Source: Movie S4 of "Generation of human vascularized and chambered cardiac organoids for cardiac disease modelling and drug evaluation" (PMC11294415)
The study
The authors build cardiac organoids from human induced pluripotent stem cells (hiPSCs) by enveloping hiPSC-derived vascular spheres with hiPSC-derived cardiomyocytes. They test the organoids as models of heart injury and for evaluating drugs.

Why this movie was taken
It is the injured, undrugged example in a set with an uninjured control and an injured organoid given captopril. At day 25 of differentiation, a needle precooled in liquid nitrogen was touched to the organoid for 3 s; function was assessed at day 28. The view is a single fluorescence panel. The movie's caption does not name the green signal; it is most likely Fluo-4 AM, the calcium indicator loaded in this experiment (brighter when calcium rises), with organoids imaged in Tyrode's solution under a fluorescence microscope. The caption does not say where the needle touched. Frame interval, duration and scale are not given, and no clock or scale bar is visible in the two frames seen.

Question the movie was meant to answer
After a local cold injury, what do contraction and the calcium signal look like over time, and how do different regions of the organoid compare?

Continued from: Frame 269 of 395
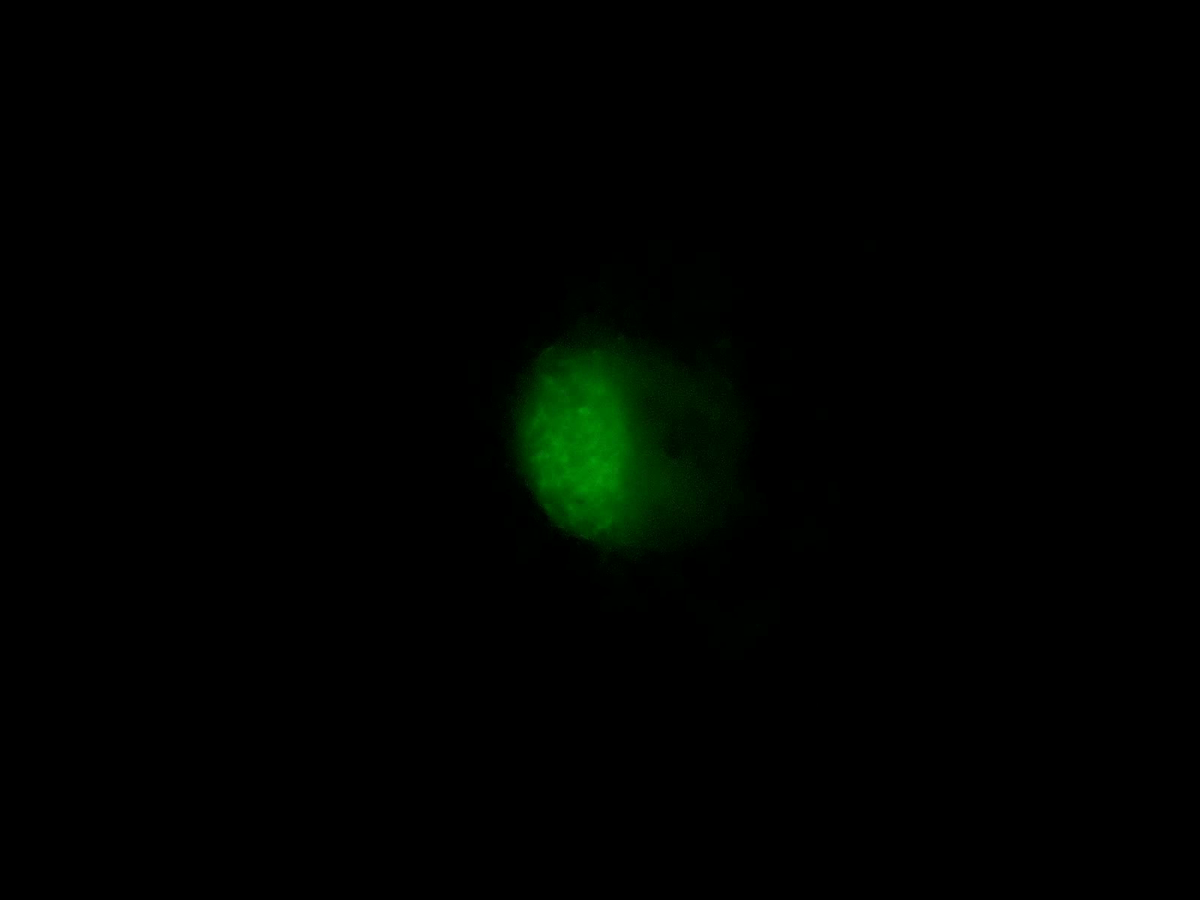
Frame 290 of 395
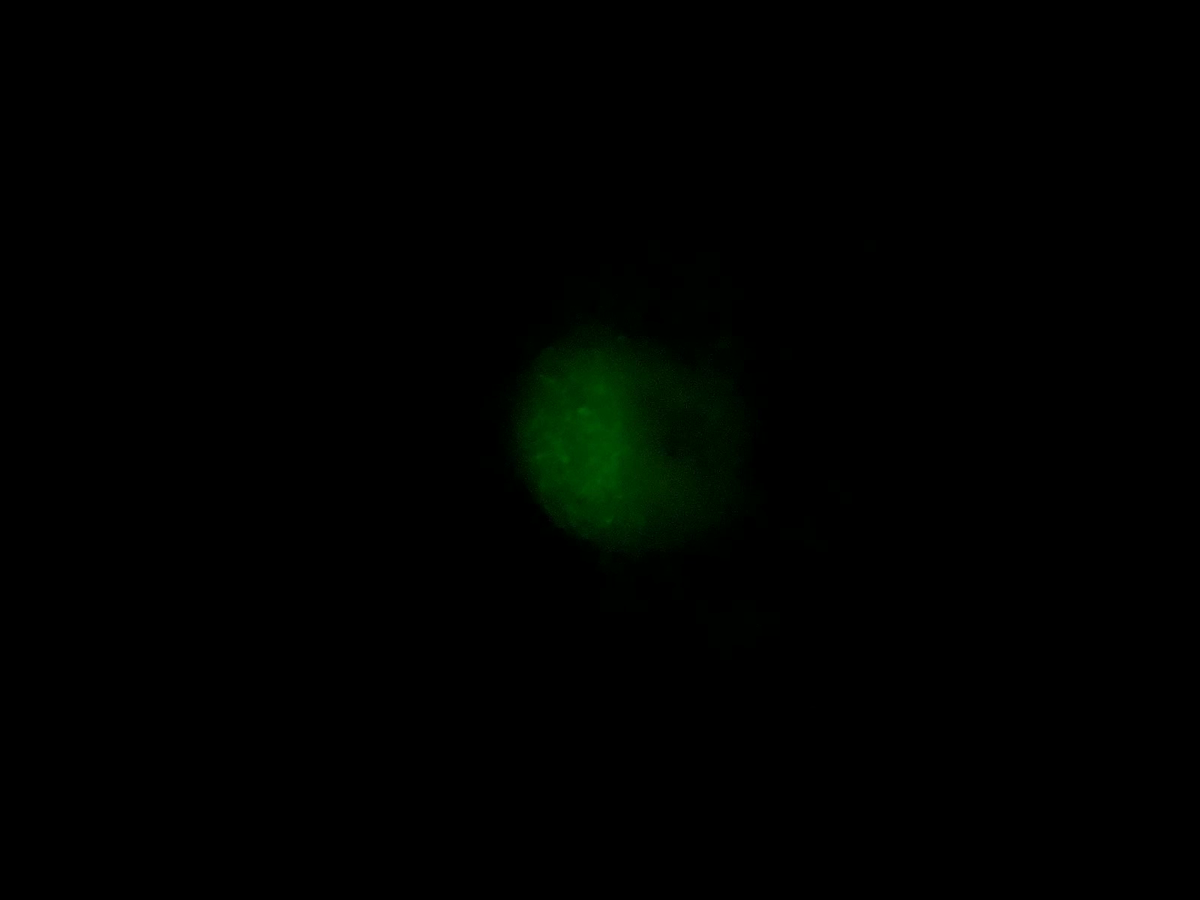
The surviving cardiomyocytes finish clearing their eighth calcium load and return to rest. Fluo-4 drops most between frames 269 and 273, eases until about 283, then barely changes through 290. No ninth upstroke has begun, though at the earlier spacing one is just coming due. Eight loads have now been removed without a visible slowing of the decay. SERCA uses ATP directly and the exchanger depends on the sodium gradient that ATP maintains, so these cells probably still have an adequate energy supply three days after injury.

The streak near the outer edge slides the rest of the way outward by about 275, and the spot deeper in holds nearly still, while Fluo-4 fades for a few frames more. Any shortening is thus over once calcium is close to rest, and the last of the tail produces no visible force.

The injured-looking half keeps its faint glow and dark patch, with no delayed transient of its own; the part of its glow that follows its neighbour fades at the same time, as scattered light should.

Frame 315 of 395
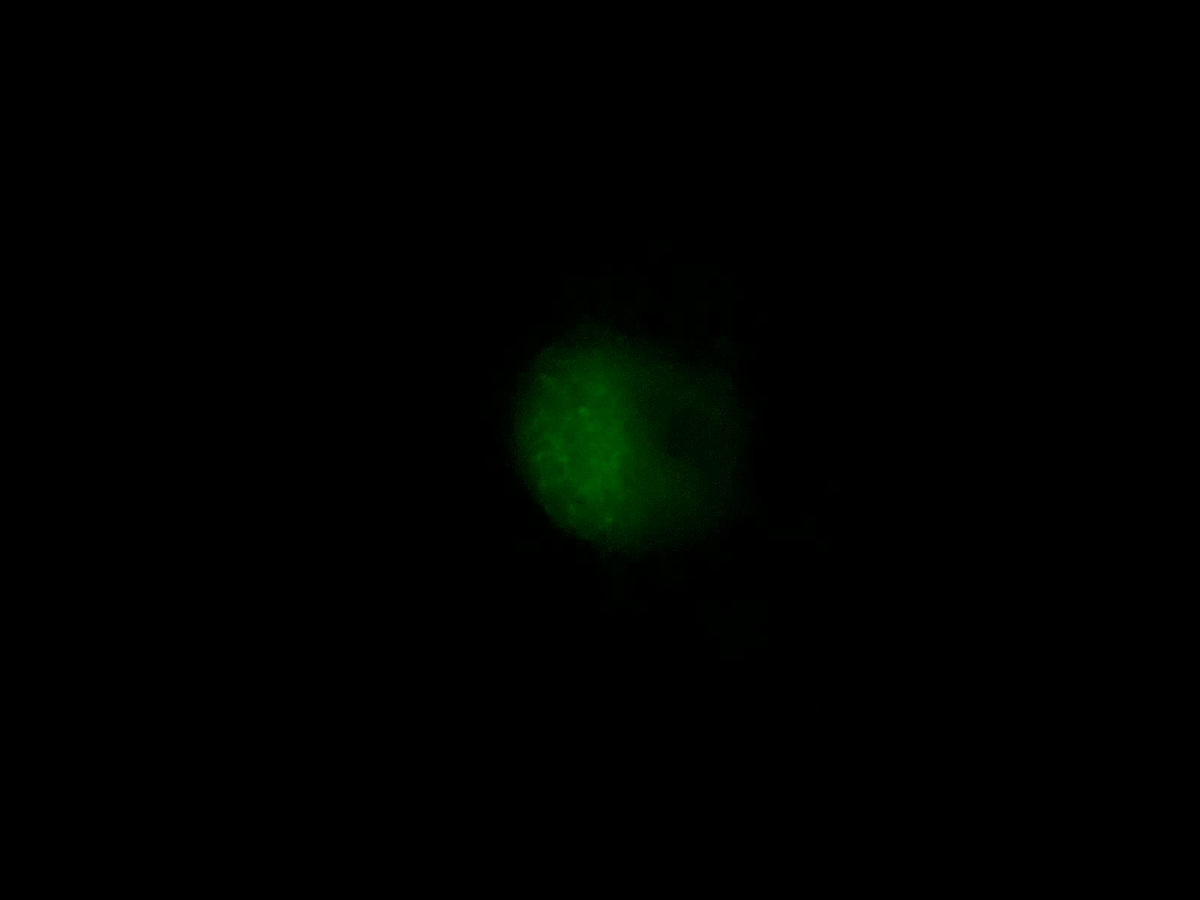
The surviving cardiomyocytes fire a ninth time and clear most of the calcium. Fluo-4 is at rest at frame 290, has made most of its rise by 294, is brightest near 298, has dropped steeply by 303, then eases through 315. It is still slightly above its 290 level, as expected for cells late in the slow phase of calcium removal. The upstroke comes roughly 33 to 41 frames after the eighth, so the rhythm shows no clear change.

The tissue bordering the silent half brightens strongly and in step with the rest, then the signal drops off abruptly. In other injured hearts, border cells often have weakened coupling or calcium release. Here they evidently still join each beat, so function is probably lost over a short distance, though scattered light blurs the exact edge.

The outer streak moves inward by 294 and is mostly back by 307, while the deeper spot barely moves. The injured-looking half again shows no transient of its own.

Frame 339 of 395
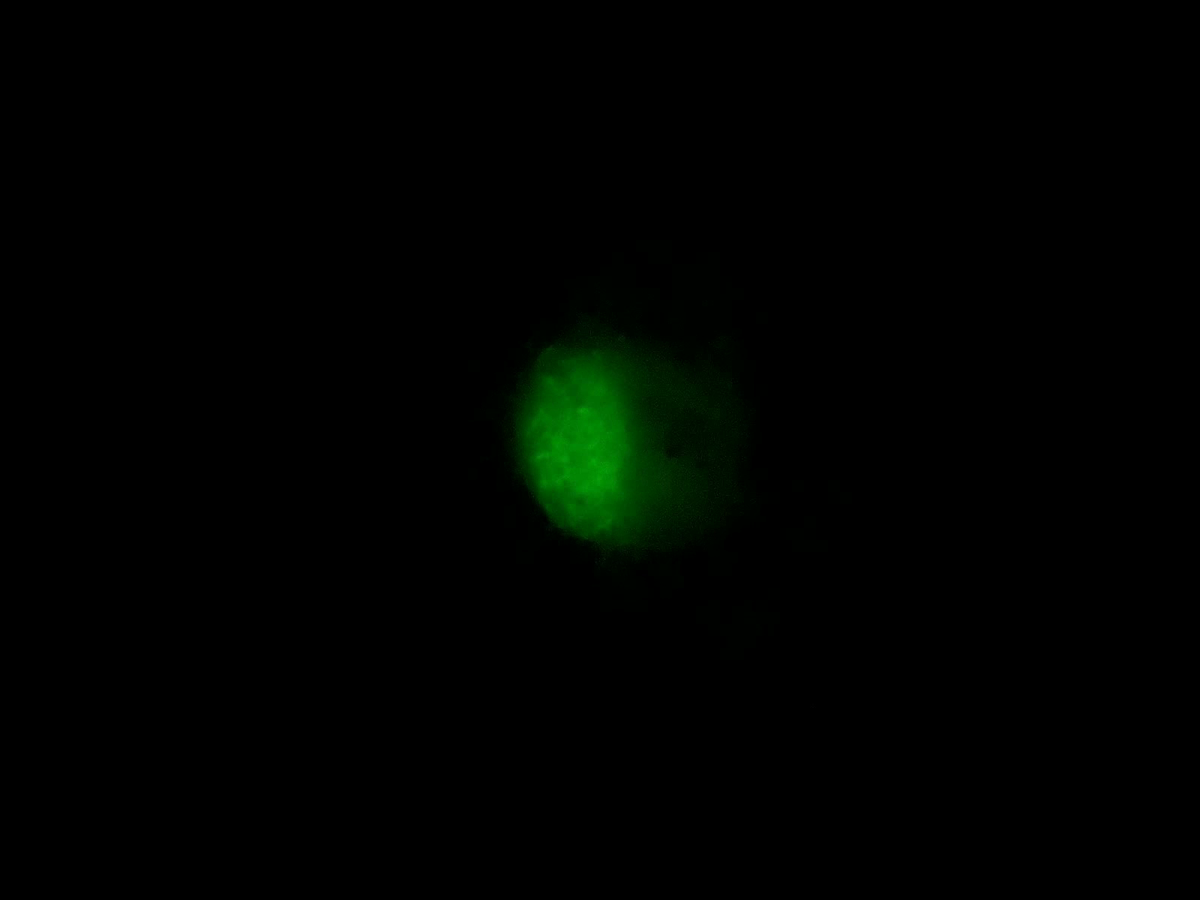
The surviving cardiomyocytes rest briefly, then fire a tenth time and are already clearing the calcium. Fluo-4 eases down through frame 323 and is still low at 327. It is near its maximum by 331, remains high at 335 and has dropped well down by 339. Averaged over all ten upstrokes, the interval is still about 35 frames, so their pacing holds.

Many isolated hiPSC-derived cardiomyocytes have almost none of the potassium current that steadies resting voltage (PMC4315032), so they can drift to threshold unaided. In engineered heart tissue, however, hiPSC-derived muscle can carry this current and still beat on its own (PMC5918194), so a few pacing cells could equally drive the rest. Fluo-4 shows no gradual climb before this upstroke. Any calcium release helping to set the pace is therefore too small or local to see, or confined to cells outside this view.

The streak near the outer edge is inward by 331 and mostly back at 339, while the deeper spot barely moves, so a small movement, probably contraction, still accompanies release. In the injured-looking half, the darkest spot stays put and only a glow that weakens away from the boundary changes; a tenth beat still does not recruit it.

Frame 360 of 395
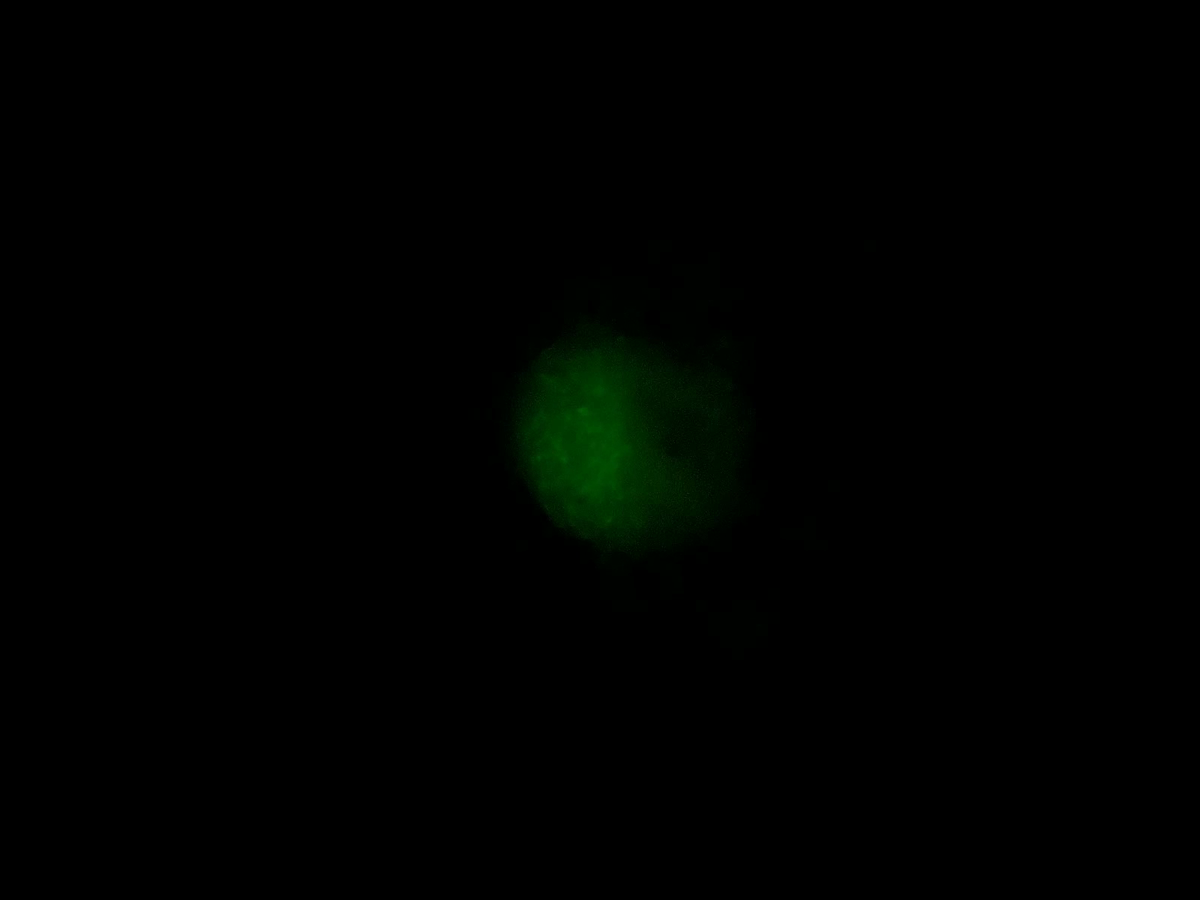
The surviving cardiomyocytes clear their tenth calcium load and come back to rest. Fluo-4 falls most between frames 339 and 343, more gently to about 353, then barely changes through 360. No eleventh upstroke has started; it is about due, so this is no sign of a missed beat.

The streak near the outer edge, already mostly back, slides the little that remains by about frame 348 and then holds, while the deeper spot stays put. The muscle thus has a quiet interval at resting length before the next beat.

The injured-looking half shows no delayed transient. Its darkest spot stood out at 339 but blends into the broader dark patch at 360, as the glow around it fades. That spot therefore probably lacks dye and also receives less of its neighbour's light than the tissue between them, as a pit or dense debris might, though compression could hide it at low signal.

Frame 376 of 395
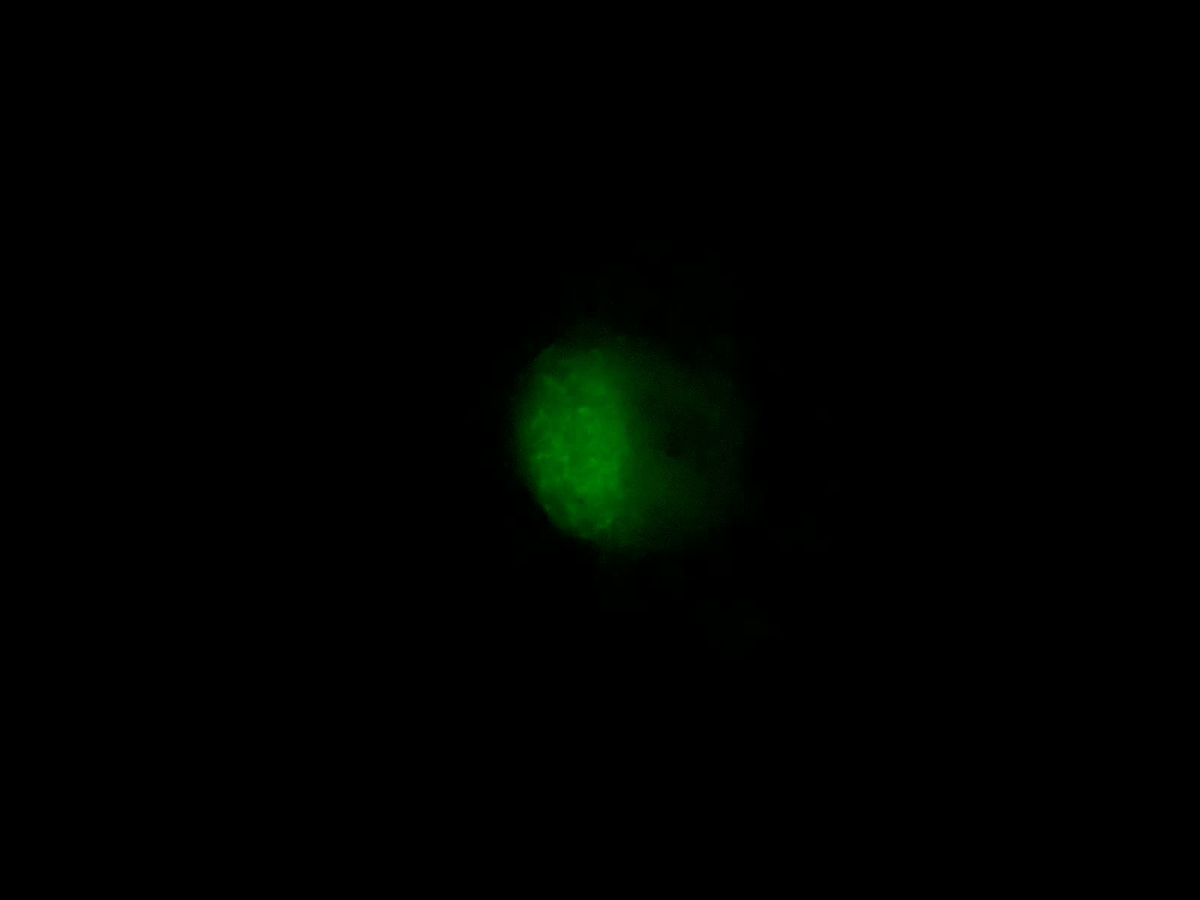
The surviving cardiomyocytes fire an eleventh time and are already clearing the calcium. Fluo-4 is at rest at frame 360, makes most of its rise by 363, peaks near 368, drops steeply by 371 to 373 and is still above rest at 376. This upstroke follows the tenth by about 34 frames, close to the 35-frame average, so the source of excitation remains steady.

The streak near the outer edge is inward by 363 and mostly back by 376, while the deeper spot barely moves, so a small movement, probably contraction, still accompanies calcium release.

In the injured-looking half, the darkest spot reappears as the boundary glow rises around it, yet stays darker than its surroundings and in place. This supports a dye-free spot that catches little of its neighbour's light. No separate transient appears. The active tissue's straight lower and inner edges partly follow compression blocks, so the inference that function is lost over a short distance is less secure.

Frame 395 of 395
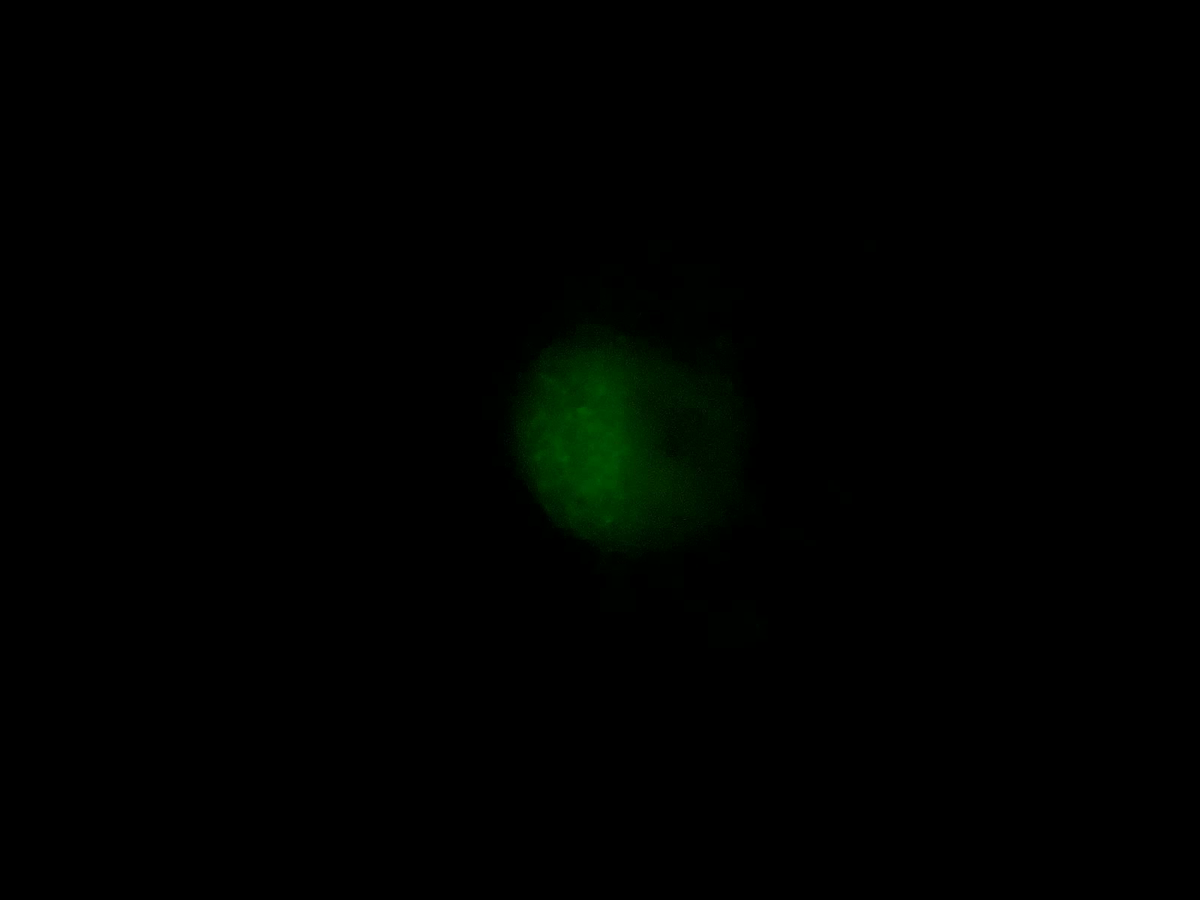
The surviving cardiomyocytes clear their eleventh calcium load and end the movie at rest. Fluo-4 drops fastest from frame 376 to 382, eases until about 389, then barely changes through 395. A twelfth upstroke would only just be due, so its absence is no sign of failure. The outer streak makes the last part of its return by about 382 and the deeper spot hardly moves, so the remaining relaxation ends as calcium nears rest.

In the injured-looking half, the dark patch persists and no late transient appears. Across eleven beats, then, one half cycles calcium and probably contracts slightly in a steady rhythm, while the other shows no detectable activity of its own. The simplest reading is a local loss of functional muscle that leaves pacing and calcium handling working beside it. Poor dye loading, depth or focus could still hide weak activity, and without the needle's position the cold injury remains the probable rather than proven cause.

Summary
This organoid is engineered human heart muscle, imaged three days after a freezing touch. One half fires eleven calcium transients, starting near frames 12, 47, 82, 119, 152, 188, 222, 257, 292, 328 and 362, 35 frames apart on average and seldom off by more than two. In each, Fluo-4 (the probable signal) jumps within a few frames, peaks and falls quickly, then fades slowly to rest. This fits calcium entry triggering sarcoplasmic reticulum release, followed by removal through SERCA and the sodium-calcium exchanger. Peaks are similar and the resting level sinks only a few percent, so removal keeps pace with release. The whole half rises within about half a frame, as expected of coupled cells, although frame rate and compression could hide a fast wave. Some tissue near the outer edge shifts slightly with each transient and returns, probably contraction. The other half produces no detectable transient of its own. Its dark patch persists, and it only brightens faintly in step with the beats, by about four fifths beside the boundary and one fifth at its far side. A similar glow appears outside the organoid, so this is probably mostly scattered light.

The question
The movie answers this partly. The regional comparison is clear: one half cycles calcium steadily, while the other shows no transient of its own (compare active frames 95 and 199 with resting frames 290 and 395). In the uninjured control and the captopril-treated organoid, the whole disc cycles calcium together, so a silent half is not ordinary for this preparation. The silence is probably the cold injury, but poor loading, depth or focus could contribute, and the needle's position is unknown. The active half's rhythm resembles the control's (about 33 frames per beat). Its transient lasts about 10 frames at half height, against about 8 in both other movies. That may mean slower calcium handling, but these are single organoids and the frame interval is not given.

Contraction is less clear. One outer streak moves inward by less than one percent of the organoid's width, for example by frame 189 and about halfway back by 199; another outer streak moves slightly the other way. No comparable movement is seen at the dark spot in the silent half.

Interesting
The silent half keeps a faint glow around its dark patch when its neighbour rests (frames 80, 290, 395). It may contain living cells that do not cycle calcium, such as vascular cells or uncoupled cardiomyocytes. Confidence is low, since autofluorescence or background would look similar. Live/dead, troponin and CD31 staining, plus an ionophore to reveal loaded dye, would separate these.

Active tissue bordering the silent half rests brighter than tissue farther out, yet brightens proportionally less (frames 117 to 129; about 1.5-fold of its resting signal against 2.1-fold). It could hold raised resting calcium or non-cycling cells. Confidence is low, because thickness and background matter. A ratiometric indicator with confocal sectioning, comparing injured and control organoids, would test this.

The outer streak is fully displaced while calcium is only about half risen, then returns roughly in step with calcium; other spots return earlier. In other hiPSC-derived cardiomyocytes, contraction starts after calcium and can end slightly before it (PMC5754453). The early return fits, but so early a full shift suggests that changing brightness mimics part of the motion. Confidence is moderate. Brightfield motion recorded beside the calcium signal, with and without blebbistatin, would separate movement from apparent movement.

